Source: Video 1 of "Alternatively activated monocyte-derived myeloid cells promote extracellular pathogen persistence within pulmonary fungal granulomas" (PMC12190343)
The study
The authors infect C57BL/6 mice through the nose with a Cryptococcus neoformans strain lacking glucosylceramide synthase (Δgcs1), which gives a long-lasting lung infection with granulomas, and study how immune cells and yeast interact there.

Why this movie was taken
To watch yeast and immune cells in real time in living lung tissue, alongside flow cytometry. Lungs from infected CD11c-YFP reporter mice were filled with agarose, cut into 300–350 µm slices, antibody-stained, rested for 12 h and filmed by confocal microscopy at 37 °C as Z-stacks over time. On-screen label: 70 days post infection (dpi). Colours: red, Δgcs1 yeast (mCherry reporter); magenta, CD31 (blood vessel endothelium); green, CD11c-YFP (myeloid cells); cyan, CD11b (myeloid cells); blue, CD3 (T cells). White signal is not explained by the label. The movie opens with a title card; the last frame has a 50 µm scale bar and clock 1:31:38 (probably h:min:s). Frame interval not stated; whether there are several clips is unsure.

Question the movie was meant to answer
Where are the yeast relative to the labelled immune cells, and how do the cells and yeast behave over time?

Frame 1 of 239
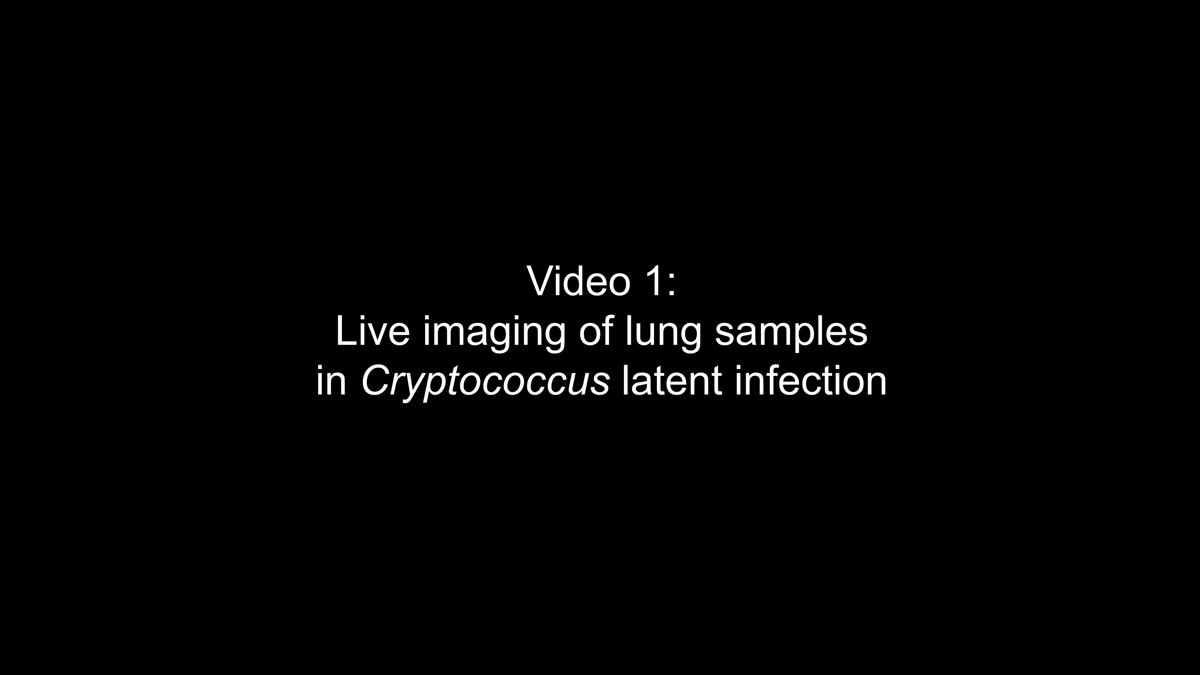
The system is a mouse lung holding a persistent fungal infection. Inhaled Cryptococcus reaches the alveoli, where CD11c-bearing alveolar macrophages and dendritic cells meet it first; CD11b-bearing monocytes, the macrophages derived from them and neutrophils arrive from the blood across CD31-positive endothelium, and CD3 T cells follow. In other work, T-cell IFN-γ helps macrophages restrain the yeast, which can otherwise survive and bud inside phagosomes, and macrophages and lymphocytes wall off what they cannot clear as a granuloma. Glucosylceramide lets C. neoformans grow at the neutral pH and high CO2 of the alveolar space. The Δgcs1 strain lacks it and so grows poorly outside cells, yet still grows at the low pH of the phagolysosome and is contained in lung granulomas [PMC3024982], which probably explains why it lingers inside host cells rather than spreading.

The movie will test whether mCherry yeast sit inside or beside the labelled myeloid cells, where T cells and vessels lie around them, and which partners move. A slice has no blood flow, so any movement must come from cells already in the tissue.

The opening frame is only a title card, calling the infection "latent". It shows no tissue, so the infection's present state, including whether the yeast are quiescent, cannot yet be judged.

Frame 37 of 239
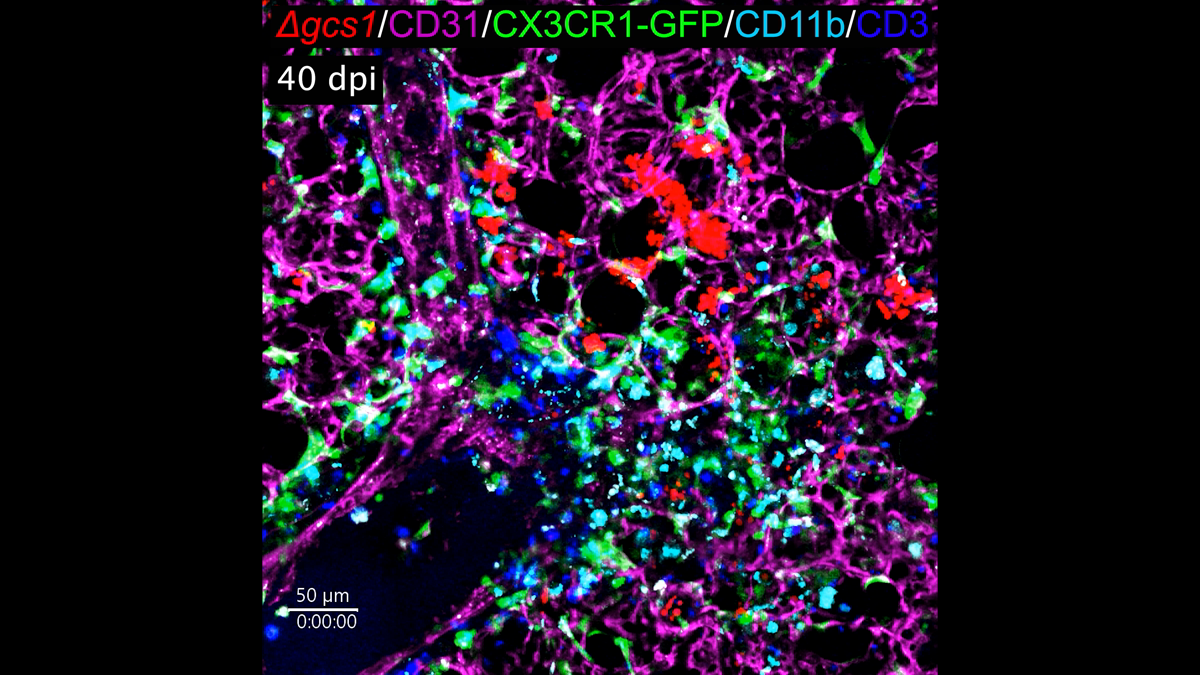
At 40 days the lung holds yeast and a cellular immune response in neighbouring but partly separate places. The mCherry yeast form grape-like clusters along and between open alveoli whose CD31-positive capillary mesh persists. Beside the large CD31-bordered lumen, probably a vessel or airway, CX3CR1-GFP cells, CD11b cells and CD3 T cells have packed into an infiltrate that replaces much of the airspace and contains fewer, smaller groups of yeast. This fits recruitment around large vessels and an early or loosely organised granuloma rather than a closed wall.

Many yeast clusters are about the size of a macrophage, yet only some touch or overlap GFP or CD11b signal. The others may sit inside alveolar macrophages, which usually lack CX3CR1 and have little CD11b, so neither label would show them; extracellular clumps remain possible. The reporter in this clip is CX3CR1, so CD11c cells are not marked.

The clock reads 0:00:00, so movement and budding cannot be judged yet.

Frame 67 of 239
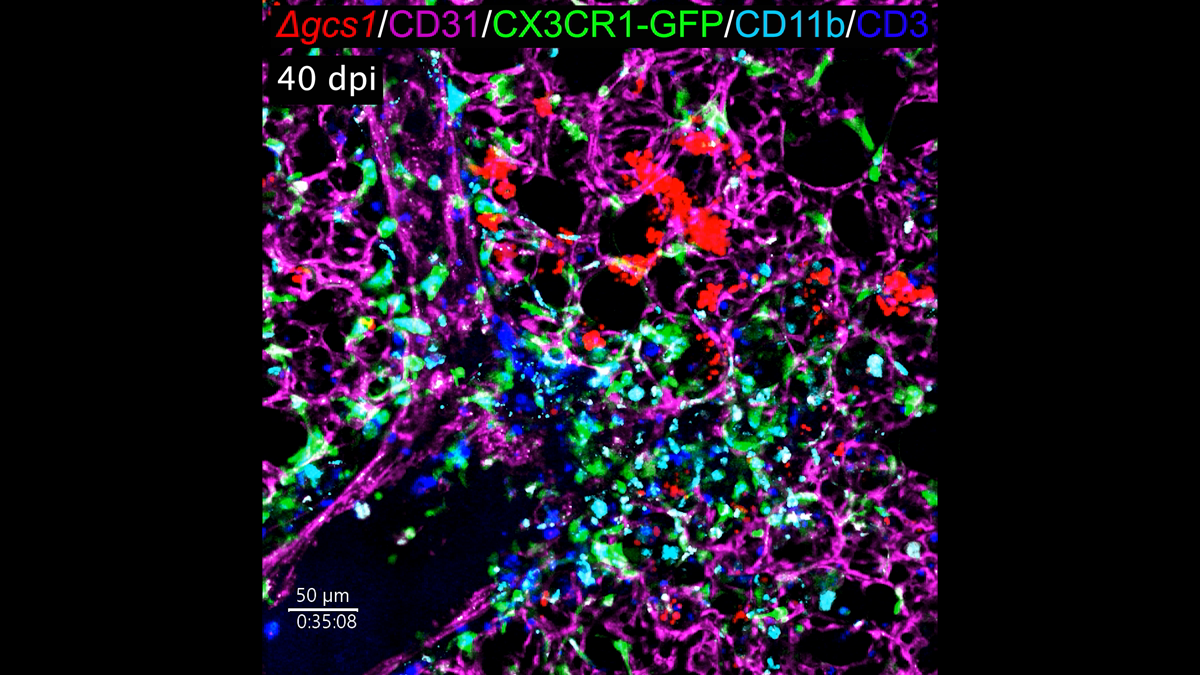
The infiltrate is reorganising while the fungal burden stays put: over 35 minutes CX3CR1-GFP cells and CD3 T cells change position and shape, but the large mCherry yeast clusters keep their outlines and places among the alveoli. From about 17 minutes several GFP and CD3 cells lie against each other along the CD31-bordered rim of the large lumen. With no blood flow, they probably crawled there from nearby tissue or from another depth, although cells loose in the lumen could simply drift.

Motility is uneven. Many rounded CD11b cells, and a large spread GFP cell in the infiltrate, stay in place, as expected of settled macrophages, though poor health in the slice could also slow cells. At one outlying yeast cluster, by contrast, a CD11b-bright cell works over the surface for about 25 minutes and then crawls off along the alveolar wall, covering nearly 40 µm by 0:35, about 4 µm/min. The yeast cluster does not shrink. This looks like a phagocyte that inspects the clump and leaves it, although the cell's own mixed signal could hide a single swallowed yeast.

Fixed clusters suit yeast held inside sessile macrophages or stuck to alveolar walls. No budding is resolved, but 35 minutes is too short to call them dormant.

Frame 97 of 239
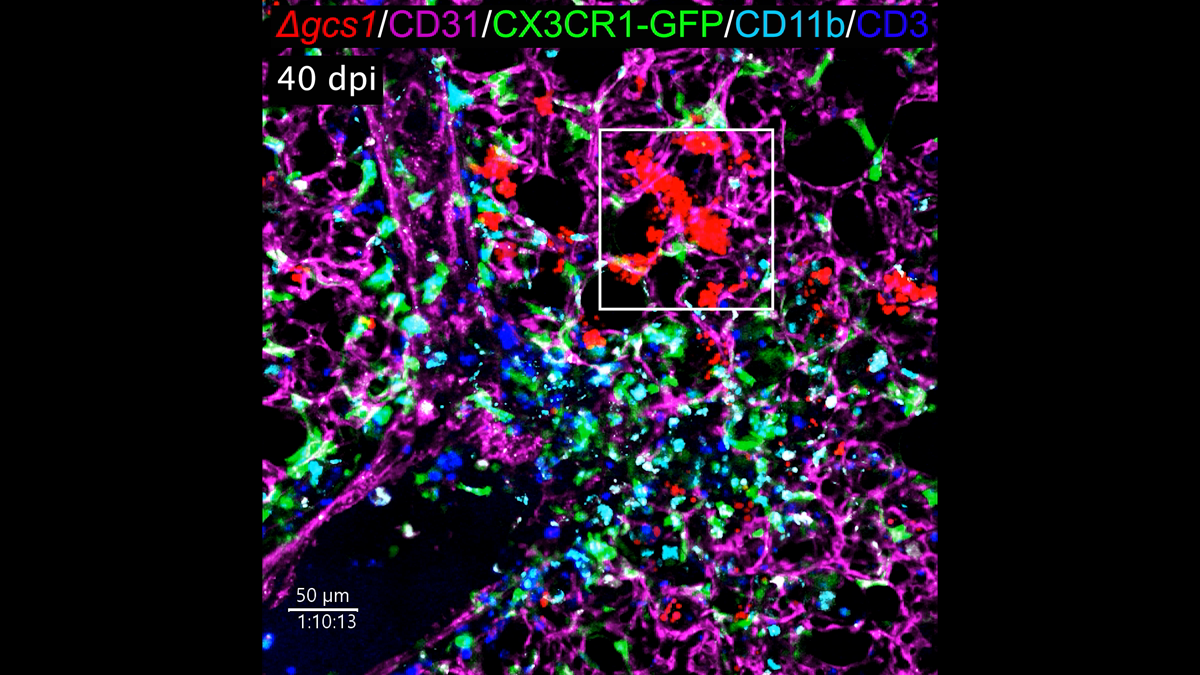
CX3CR1-GFP cells and T cells keep patrolling while the yeast stay put, now for 70 minutes. Along the large lumen, GFP cells switch among rounded, curved and drawn-out shapes from one six-minute step to the next, ending with a strongly elongated cell. Such remodelling fits active crawling better than the passive drift I allowed earlier. CD3 cells also regroup near the rim, still beside GFP cells, and others appear beside the narrower CD31-lined tube.

Within the infiltrate, several CD11b cells barely move, including one lobed cell close to small yeast groups. Active neighbours argue that these are settled phagocytes rather than victims of a dying slice.

The large boxed clusters keep their outlines, and a CX3CR1-GFP cell wedged between them holds its place and shape, so it behaves as a resident neighbour rather than a responder closing in. At the outlying cluster that a CD11b cell left earlier, CD11b-bright material lies on the surface again by about 1:10, so phagocyte visits probably recur without visibly dispersing the yeast. At a smaller site to the left of the tube, yeast and GFP overlap persists throughout, suggesting uptake, although stacked cells could overlap too. No budding is resolved.

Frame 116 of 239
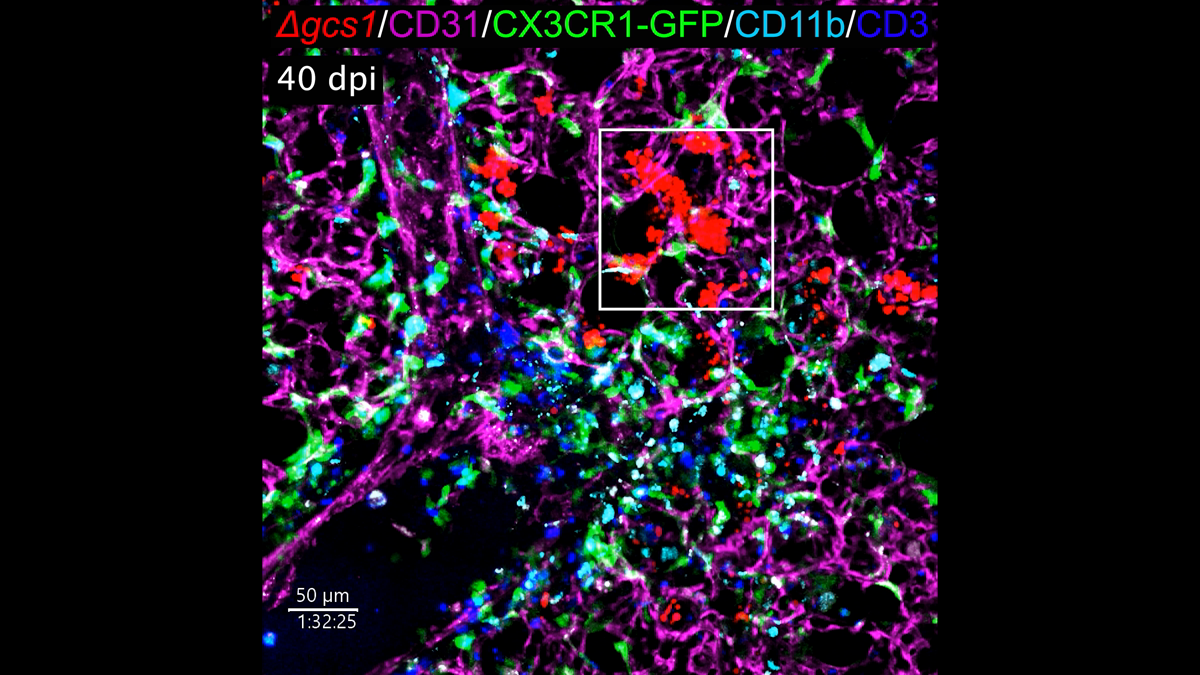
CX3CR1-GFP cells and T cells go on keeping company at the rim of the large lumen, as they have since about 0:17. Over 22 minutes the drawn-out GFP cell seen there gives way to rounded and branching GFP cells that mingle with CD3 cells in a loose group still present at the end, though its members keep rearranging. Grouping that lasts over an hour while its members change could allow antigen presentation or cytokine exchange, but a shared chemokine source would also gather both cell types, and touching cells alone do not show signalling.

The yeast burden remains fixed. Across the lower boxed cluster, CD11b and GFP signal draws out into a thin band, probably a monocyte-derived phagocyte stretching over yeast it cannot readily engulf or clear. At the infiltrate's upper edge, GFP overlaps a compact cluster throughout, again compatible with uptake.

The lobed CD11b cell I called settled dims by the end, so it may have moved out of the imaged depth. No budding or yeast loss is resolved over 92 minutes.

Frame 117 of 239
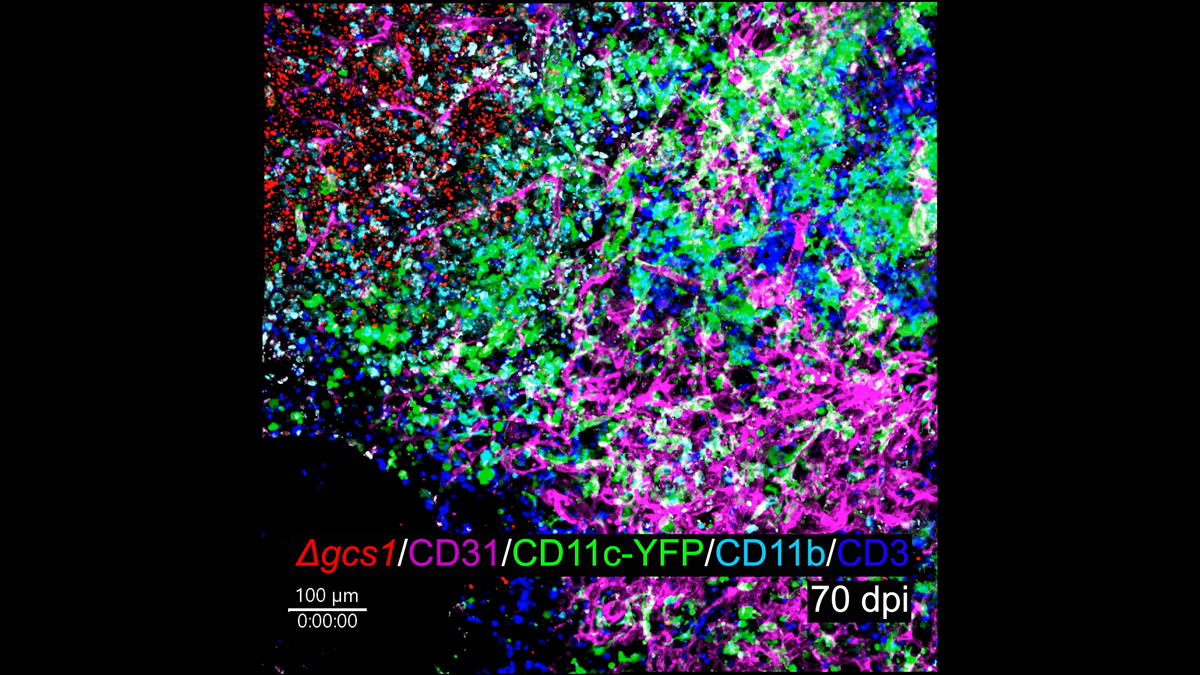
By 70 days the lung in this new clip has built a zoned granuloma. Hundreds of mCherry yeast, mostly single or in small groups, fill a core several hundred micrometres across. CD11b cells lie among them and thicken toward its edge, followed by a broad belt rich in CD11c-YFP cells, many near or overlapping CD11b signal. CD3 T cells gather mainly outside the core, in patches beside CD31 vessels, where very few yeast appear. This layout suggests that macrophages and dendritic cells contain the fungus, while T cells probably support them from the rim.

The core keeps only scattered vessels, whereas dense CD31 networks persist outside it, and open alveoli are largely gone. Sparse vessels could limit oxygen and T-cell entry, but dark gaps may hold unlabelled macrophages, dead material or poorly stained tissue, so yeast location remains unsettled.

This is different tissue at clock zero, so the contrast with 40 days is not observed progression. The reporter is now CD11c, so those cells can be placed relative to the yeast.

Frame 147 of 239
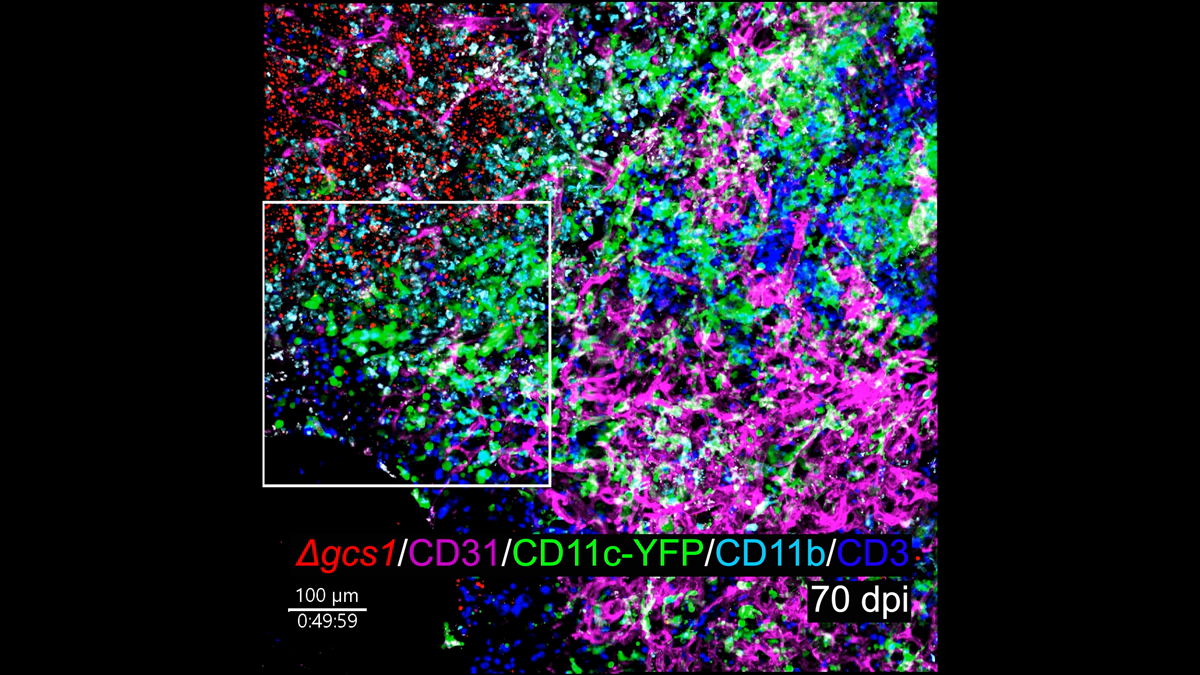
The granuloma holds its layered structure for 50 minutes while cells at its free margin remain active. The mCherry yeast core, the CD11b-rich zone around it and the CD11c-YFP belt keep their places, with most core yeast shifting only a few micrometres and no mass entry of T cells into the core. This fits containment by largely settled phagocytes, although budding in so crowded a core could be missed.

Along the curved, cell-poor space beside the granuloma, CD11c-YFP cells change shape and shift along the edge. One lower cell comes in from beyond the field, draws out to about 60 µm by 17 minutes, then shortens, backs up about 20 µm and returns, as a probing dendritic cell or macrophage might. The few yeast on this edge are not fixed either: a pair shifts about 30 µm toward the space, and from about 0:43 a single yeast moves along the edge, some 25 µm by 0:50. Nearby small bodies stay put, so bulk flow is unlikely; unlabelled or neighbouring cells may be carrying or pushing the yeast.

Nearby CD3 cells rearrange, while several rounded CD11c cells barely move. The living margin argues against general slice death, but not against poor oxygen or dead cells in the core. The space could be an airway or a cut edge, so this activity may partly be a response to slicing.

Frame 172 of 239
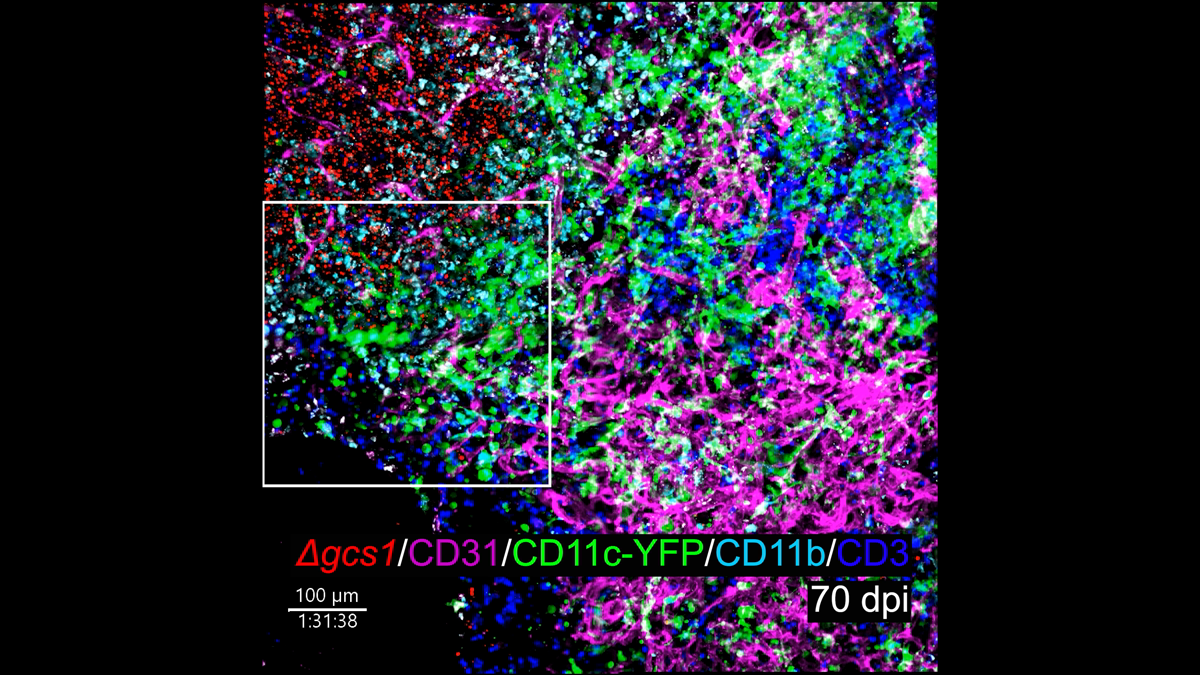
The granuloma stays contained for the full 92 minutes: the mCherry yeast core, the CD11b-rich zone and the CD11c-YFP belt keep their places, with no visible outward wave of yeast or T-cell influx. Fungal control here probably depends on a long-lived arrangement of phagocytes, although slow growth or killing would not show in this time.

At the free margin, host cells and stray yeast both move. An isolated CD11c-YFP cell low on this edge moves about 40 µm along it, mostly before 1:10, then slows and stays beside a few outlying yeast, still changing shape. The single yeast that began to move earlier passes this cell in the opposite direction without being taken up. It travels about 65 µm along the edge in 20 minutes, up to 6–7 µm/min, and stops at about 1:10. Yeast cannot crawl, and small bodies nearby stay still, so an unlabelled phagocyte probably carries it, although passing cells or local drift in the open space could also move it.

The CD11c cell could be drawn by fungal or damage signals, but one path does not prove chemotaxis. Farther up the edge, another CD11c cell dims while neighbours appear and shift, perhaps by moving through the imaged depth. Rounded CD11c cells deeper in the tissue mostly hold position, so motility remains uneven.

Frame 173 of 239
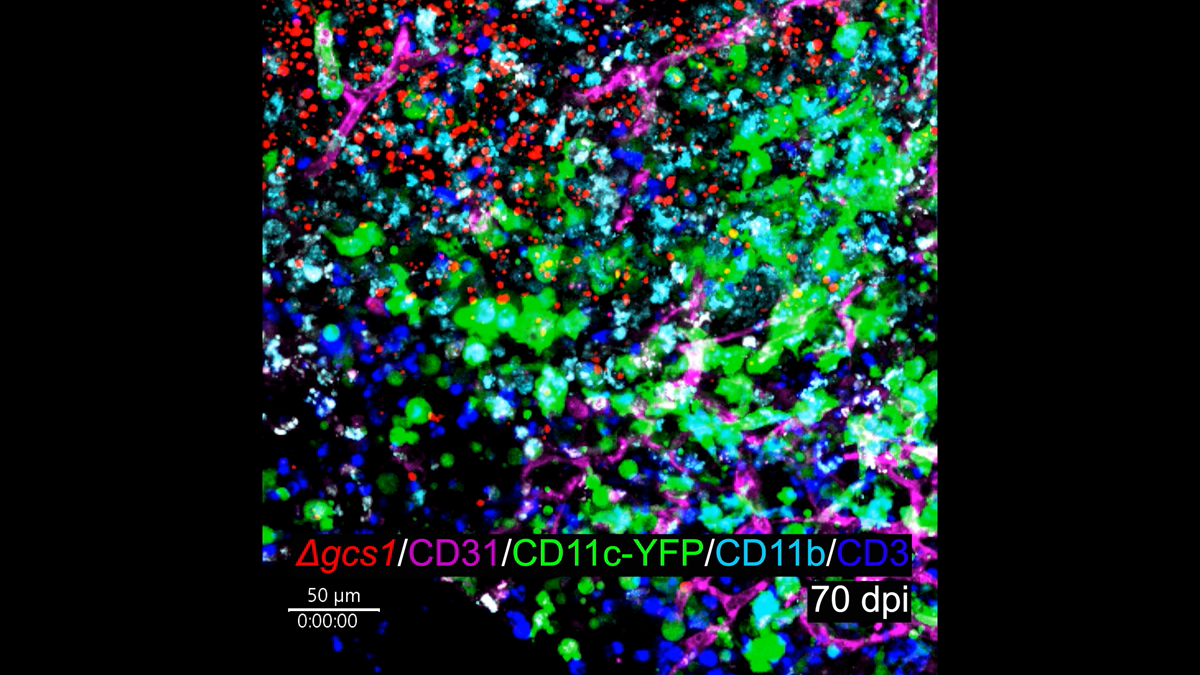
The same 70-day granuloma is now seen enlarged at its edge, with the clock back at zero, so nothing here is a change over time. The boundary is graded. In the core, most mCherry yeast, with bodies roughly 2–4.5 µm across, sit apart from one another and outside any CD11c-YFP outline, among patchy, granular CD11b signal that could be neutrophils, monocytes or remnants of dying cells. In the CD11c belt, yeast become sparse and several overlap large, spread CD11c-YFP cells, some also CD11b-positive. This suggests that macrophages or dendritic cells here take up yeast leaving the core, although stacked cells in depth could look the same. One CD11c patch about 70 µm wide may be several macrophages packed together or a fused giant cell.

A few CD3 cells lie among the yeast, so T cells are scarce in the core rather than excluded. The gaps around core yeast could be unlabelled capsule, host cells or dead material.

